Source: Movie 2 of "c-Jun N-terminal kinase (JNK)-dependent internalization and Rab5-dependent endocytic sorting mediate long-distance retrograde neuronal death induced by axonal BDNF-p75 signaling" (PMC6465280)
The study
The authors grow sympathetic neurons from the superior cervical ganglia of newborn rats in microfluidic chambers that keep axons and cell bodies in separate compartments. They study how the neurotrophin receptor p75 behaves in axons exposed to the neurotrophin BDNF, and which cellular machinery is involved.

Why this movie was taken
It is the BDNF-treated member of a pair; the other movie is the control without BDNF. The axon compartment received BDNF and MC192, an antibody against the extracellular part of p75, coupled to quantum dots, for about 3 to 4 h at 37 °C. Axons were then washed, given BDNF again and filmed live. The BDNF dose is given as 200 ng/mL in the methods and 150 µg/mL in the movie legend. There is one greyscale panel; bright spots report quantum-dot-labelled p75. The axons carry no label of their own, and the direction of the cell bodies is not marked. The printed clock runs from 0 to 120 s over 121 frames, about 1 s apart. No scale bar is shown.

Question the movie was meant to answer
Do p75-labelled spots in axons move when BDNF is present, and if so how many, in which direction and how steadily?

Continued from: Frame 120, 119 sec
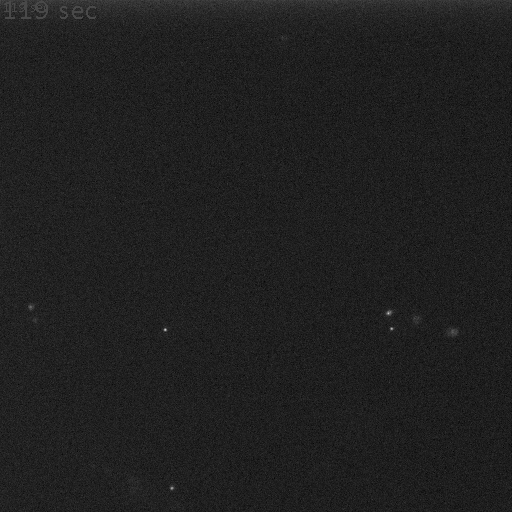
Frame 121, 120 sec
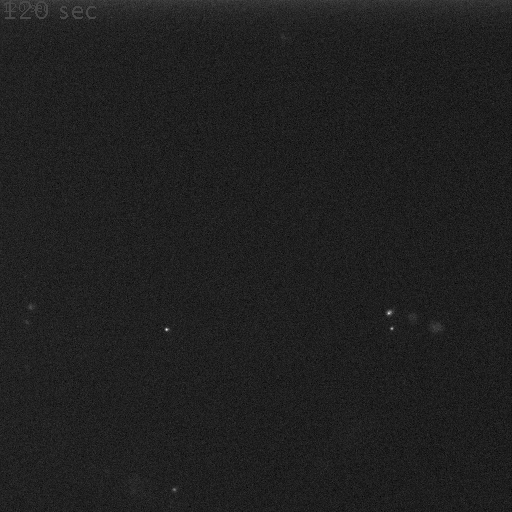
Motors are still pulling p75 along the common heading as the movie ends, with each carrier setting its own pace. The rear blurred carrier advances about four times as far as the one ahead and narrows the gap again. The front carrier shortens its step as it nears the parked p75, perhaps against a local obstacle. This divergence shows that the pair does not always speed up and slow down together. The faint spot passing below the leftmost label steps forward again on the same heading, as expected of a carrier nearing the exit.

The shuttling spot shifts slightly backward while dimming, too little to call a new run. The right-hand parked carrier does not show a further clear backward step, so unequal blinking remains likelier than reversal.

Over 120 s, most mobile p75 ran one way with pauses, while a minority shuttled or stayed put. Dynein-driven endosomes moving toward the soma fit best, but the unmarked soma and unlabelled axons leave that inferred. Dependence on BDNF needs comparison with untreated axons.

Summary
Sympathetic axons carry p75 as discrete cargo, probably endosomes holding receptor taken up with its antibody label. Directed movement is visible within the first 5 s: at least five carriers share one heading, while neighbouring label stays put. Motors then move cargo in runs and stalls, and each carrier keeps its own pace. New carriers keep entering upstream (about 32, 43, 61, 67, 71, 98, 110 and 114 s), so the traffic lasts throughout.

Pauses are often reversible. One carrier can probably be followed for about 110 s: blurred at first, then sharp and isolated, it almost stops at 22–24 s and 53–55 s, parks in the lower left from about 66 to 105 s, then runs out of the field. The upper carrier is traced from about 32 to 100 s with several stalls. A minority moves otherwise: the lowest spot shifts backward until about 20 s, holds to 61 s and then shuttles, and a faint spot comes in from the exit edge and creeps backward by 65 s. The two-lobed and leftmost labels stay in place, flickering as blinking quantum dots do. Dynein pulling signalling endosomes toward the soma fits the main heading best, but neither motor nor soma is marked.

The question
Largely answered for this field. With BDNF present, p75-labelled spots clearly move. After joining tracks across short dark gaps, I count about 16 carriers on the common heading; some joins are only probable. Two show convincing backward movement (mainly 61–66 s, the lowest spot also before 20 s), and the leftmost carrier may reverse briefly at 12–13 s. Movement is directionally persistent but uneven in speed: three nearly equal steps at 82–85 s contrast with the same carrier's stall at 93–98 s. In the movie without BDNF, most label stays at fixed sites; one carrier leaves a parked spot at about 37 s and runs out of the field by 74 s, and a second, fainter one may move a short way. The difference fits more p75 transport with BDNF, but it is one field each, with different brightness and probably fewer axons in the control. The common heading cannot be proved retrograde here. In sensory axons, virus cargo travelling with p75 made under 10% of its moves anterogradely [PMC4148448], a similar bias. Absolute speed lacks a scale.

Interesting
1. The lowest spot ends well behind its starting place, and its positions fall along a line that another carrier uses at 13–20 s. It may be an endosome held between kinesin and dynein, or surface p75 moving with the membrane. Moderately sure, given a possible identity swap when the two overlapped at 19 s. Test: acid-strip surface antibody, mark the soma side, and inhibit dynein or kinesin.

2. Three incoming paths converge near the right-hand label and then separate again. The soft carrier slows and parks there from about 65 s to the end, and another slows on approach at 119–120 s, while others pass. An axon crossing or branch could make a stalling site. Confident about the converging paths, unsure whether they share an axon. Test: image axon membrane, microtubules, mitochondria and lysosomes with p75.

3. The carrier that waits almost 40 s in the lower left does so at a bend in its path, where an earlier carrier on the same path also slowed at 24–25 s. Bends or local swellings may favour motor release, making a reserve of waiting endosomes that sets how much p75 reaches the soma. Confident about the parking and restart, speculative about the cause. Test: compare pause lengths at bends and straight stretches, with and without BDNF, using non-blinking dyes, and co-image dynein–dynactin to see whether recruitment precedes restarts.

